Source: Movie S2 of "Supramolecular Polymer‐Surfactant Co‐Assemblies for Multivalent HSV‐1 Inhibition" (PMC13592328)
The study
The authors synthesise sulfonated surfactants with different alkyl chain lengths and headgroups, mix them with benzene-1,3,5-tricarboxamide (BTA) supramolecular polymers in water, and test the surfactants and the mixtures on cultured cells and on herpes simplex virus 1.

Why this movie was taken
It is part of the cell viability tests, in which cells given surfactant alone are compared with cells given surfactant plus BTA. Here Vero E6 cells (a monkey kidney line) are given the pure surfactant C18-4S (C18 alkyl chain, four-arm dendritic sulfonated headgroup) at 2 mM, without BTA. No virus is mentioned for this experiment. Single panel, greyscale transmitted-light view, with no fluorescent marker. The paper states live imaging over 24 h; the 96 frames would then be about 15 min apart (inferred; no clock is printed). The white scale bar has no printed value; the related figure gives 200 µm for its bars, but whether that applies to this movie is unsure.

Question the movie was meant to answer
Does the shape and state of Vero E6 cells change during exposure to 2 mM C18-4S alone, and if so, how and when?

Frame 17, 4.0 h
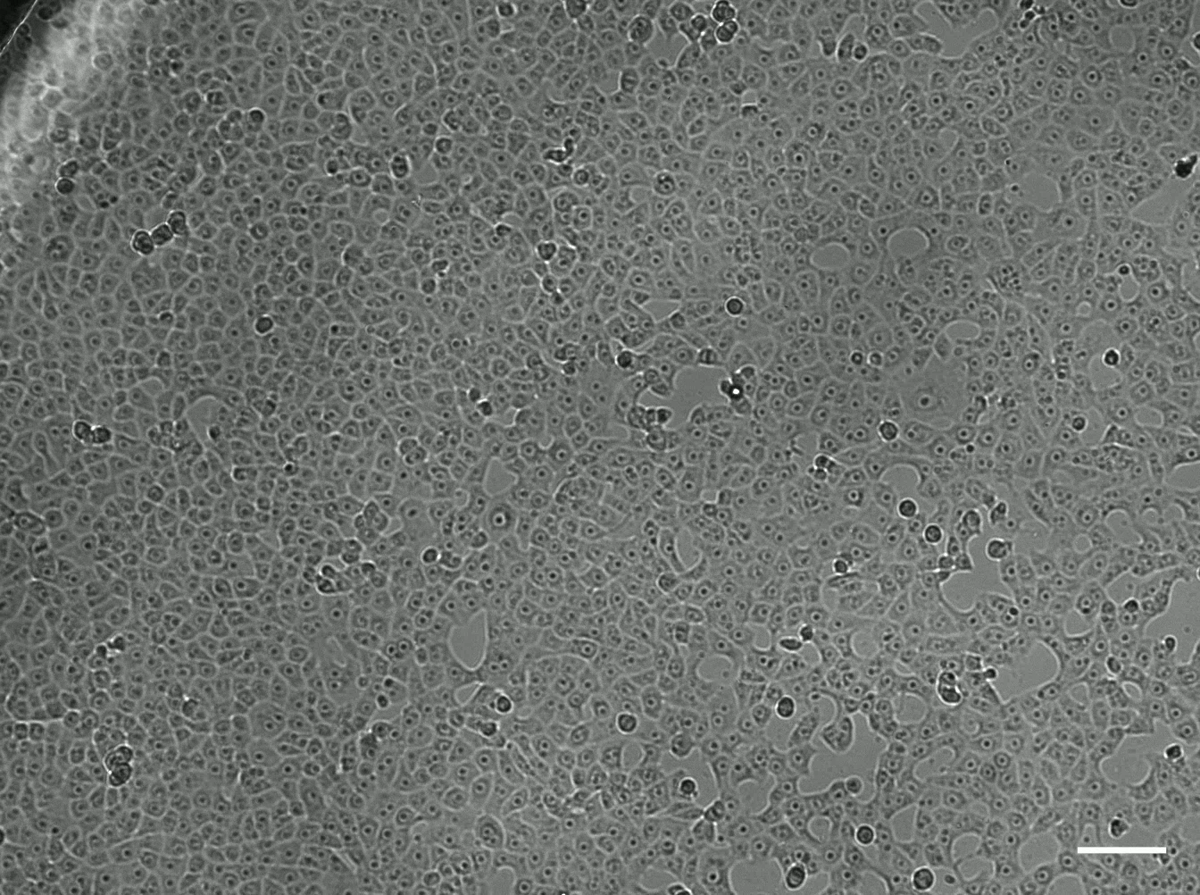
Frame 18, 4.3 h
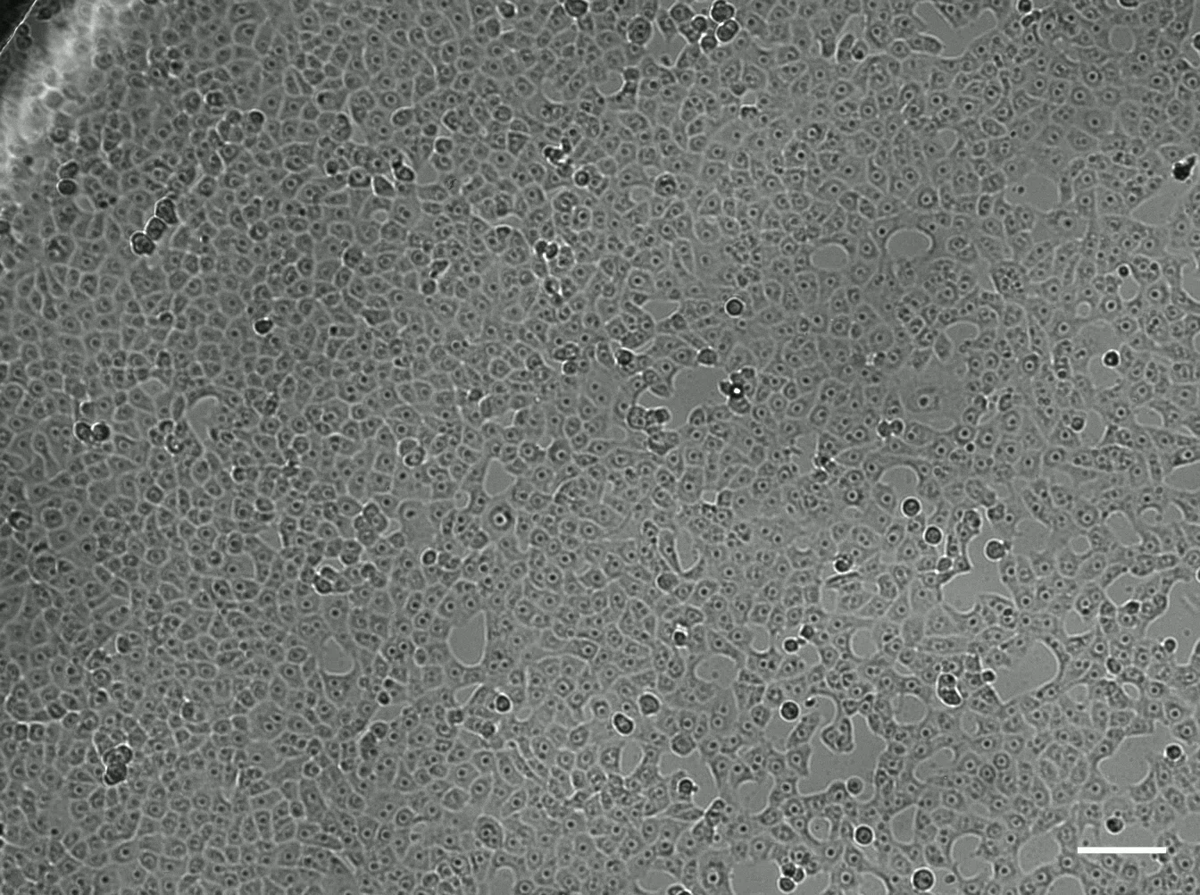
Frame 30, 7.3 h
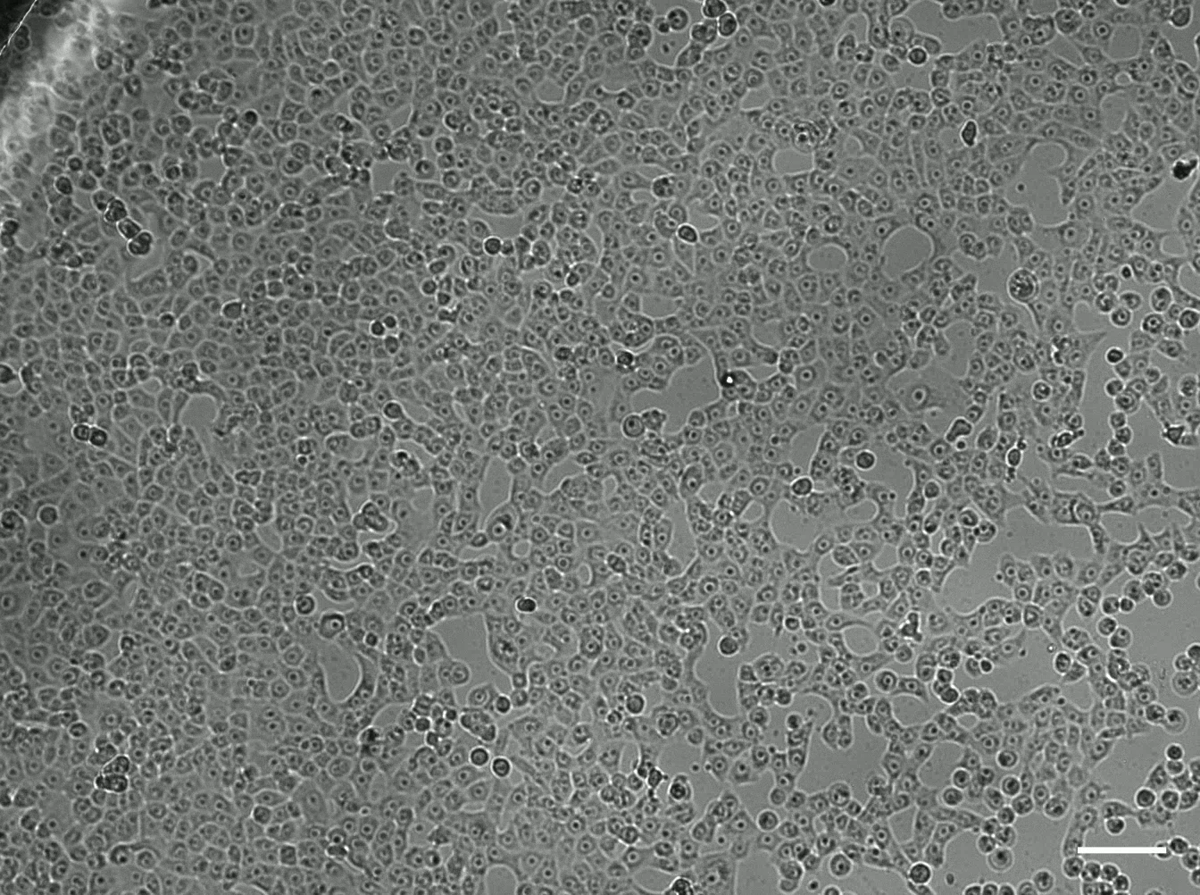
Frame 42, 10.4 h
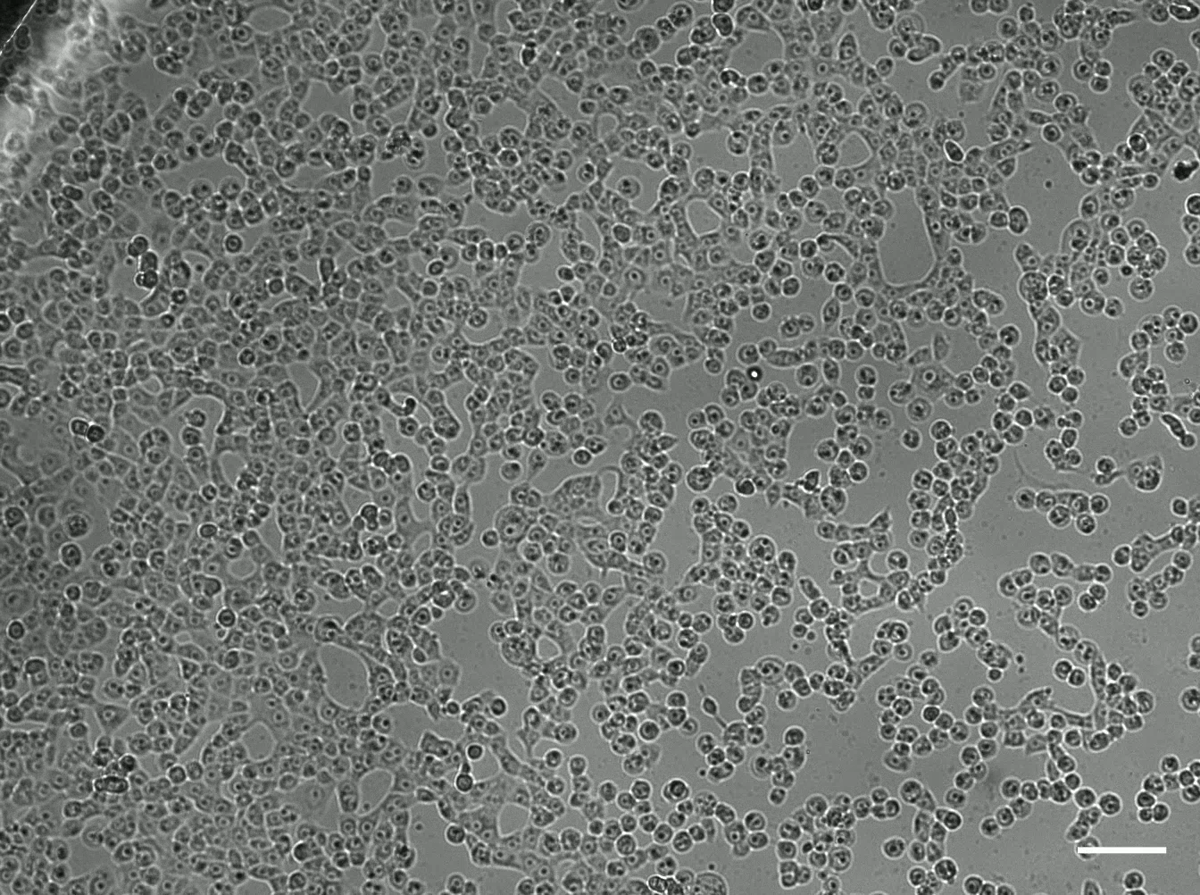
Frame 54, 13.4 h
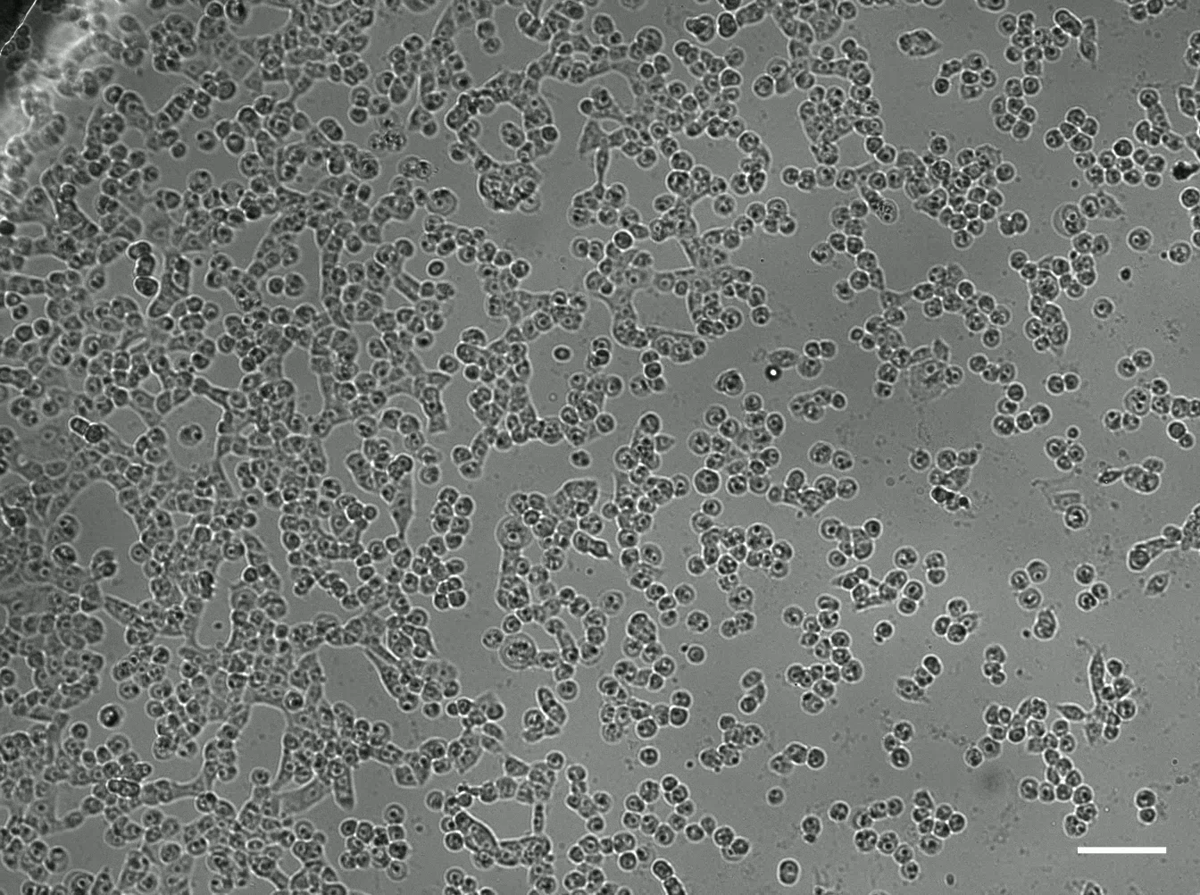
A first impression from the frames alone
Rounding crosses the Vero E6 sheet as a front, from sparse to crowded cells. Cells all bathed in the same medium do not fail together. Rounding starts at the margin of the sparse side at about 6 h, fills that side by about 9 h and reaches the crowded side mostly after 9.5 h, when crowded cells still lie flat a short distance from fully rounded ones. A dose effect with no spatial dependence would not give this order. Guesses: less surfactant per unit of membrane where cells are dense, mechanical support from neighbours, rounded cells destabilising the next row, or a gradient near the well wall. Density and position are confounded here, so the cause is open.

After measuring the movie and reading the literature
Sparse side of a cell sheet collapses first
In one well of monkey kidney cells given a toxic surfactant, cells on the thinner-populated side far from the well wall round up and open bare gaps hours before cells on the crowded side near the wall, but one well cannot say whether crowding, position or uneven dosing is the cause.

This rests on one well. No replicate, reversed density gradient or dose measurement exists, single cells were not tracked, and the figure showing the experiment could not be opened. The cause is therefore untested.

What is seen is an order. The Vero E6 sheet starts about a quarter less dense on the right. By frame 43 about 35% of the rightmost band is bare against 2% of the leftmost. After correcting for the extra floor that sparse cells expose when they round, timing still runs from 17.4 to 9.9 nominal hours over 389 of 396 blocks. Shuffled patches agree: at frames 28-32 rounding is under way in 5 of 8 right and 0 of 8 left patches, and at frames 42-60 all 8 right patches are fully rounded but only 2 of 8 left. Before frame 28 neither side of the second sheet shows it (0 of 32).

It is not shown to be a front. Contrast inside cell-covered pixels rises over about 4.5 h locally, as long as the lag across the field. I first took its early part as a common onset, but this depends on the baseline, hinge fits have no trend, and the patches contradict it, so I withdraw it. Several measures of the earliest change show no sparse-first order, which limits the claim to visible rounding and retraction.

Density and wall distance are confounded. In non-overlapping blocks, wall distance predicts corrected timing with density removed (partial r -0.61 to -0.71), while density adds 0.00-0.07 beyond wall distance; on the uncorrected measure density keeps 0.30-0.40. This leans towards something tied to position without excluding crowding. Sample was exchanged with no mixing step stated at a dose just above the CC50, so a dose gradient is a serious rival, alongside adhesion or support in crowded cells. Shortage of surfactant per membrane is unlikely by stoichiometry (inference). The BTA movie shows no collapse, which controls for imaging but cannot test repetition.

The paper's text and captions use the movie only to show toxicity. Weaker detergent toxicity in crowded cultures, including for Triton X-100 and SDS, is already reported, and true travelling death waves are known for ferroptosis. What remains is one within-well example of a known tendency. Hours are nominal because 10 min over 24 h does not fit 96 frames.

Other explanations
Rivals 1-3 can act together, and none was tested directly.
1. Dose or environment gradient within the well (about 35%). FOR: 20 µl medium swapped for 20 µl sample, no mixing step stated; 2 mM is close to the CC50 of 1.80 mM; position outlasts density on the normalised measure. AGAINST: diffusion over about 1 mm should take only hours (inference); no concentration was measured.
2. Crowding through adhesion, mechanical support or cell state (about 30%). FOR: rho 0.69-0.78 with timing; cells on the left pull into connected cords. AGAINST: partial r near zero on the normalised measure.
3. Geometry: sparse cells expose more floor for the same rounding, and gaps exist on the right within the first hours. It inflates the raw bare-area gradient but cannot explain rounding of 5 of 8 against 0 of 8 patches (about 20% as main cause).
4. Row-by-row or trigger-wave spread (about 8%). FOR: bare-area timing is near-linear with distance from the wall; new bare area mostly extends existing gaps, though this is also plain widening; rounding is side-to-side in a crop. AGAINST: local rise as broad as the lag; timing residuals barely related to early gap distance (rho -0.10 to 0.14).
5. Less surfactant per membrane in crowded zones (about 5%). AGAINST: large surfactant excess over membrane lipid by my estimate (inference).
6. Optics or wall shading alone (about 2%): rounding is plain by eye; the dim extreme left edge is unreliable.

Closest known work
Nearest, opened by passages: PMC1968209. N-dodecylimidazole, a detergent-like compound, is less toxic at high cell concentration; Triton X-100 and SDS behave similarly; earlier monolayer work saw less toxicity as confluency was approached; shortage of detergent per membrane is proposed. Same: crowding goes with resistance to detergents. Differs: comparison between cultures by survival. Left as new: only the within-well spatial order over time, for this surfactant, in one well.
PMC11639682, opened by passages: ferroptotic trigger waves at about 5.5 µm/min, resistance at high confluency. Same: spatially ordered death. Differs: constant-speed wave and mechanism are demonstrated there; neither is here.
PMC8717939, not opened, opening of abstract only: cell density and ferroptosis in liver cancer cells.
PMC8024881, not opened, abstract only: edge effect between wells of 96-well plates, not within a well.

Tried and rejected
- Common onset with graded completion: proposed from a check, withdrawn after baseline change, hinge fits and 48 shuffled patches.
- Random-forest patch classifier: 97-99% held-out accuracy at the extremes, but noisy crossing times and a weak gradient (medians 8.8 h left, 7.3 h right); not relied on, though it points the same way.
- Rounded-cell template: missed most visible rounded cells.
- First bare mask too strict, relaxed after overlay. The 5% bare threshold is contaminated by smooth flat cytoplasm at the start.
- Not done: single-cell tracking, replicate wells, reversed gradient, dose measurement.

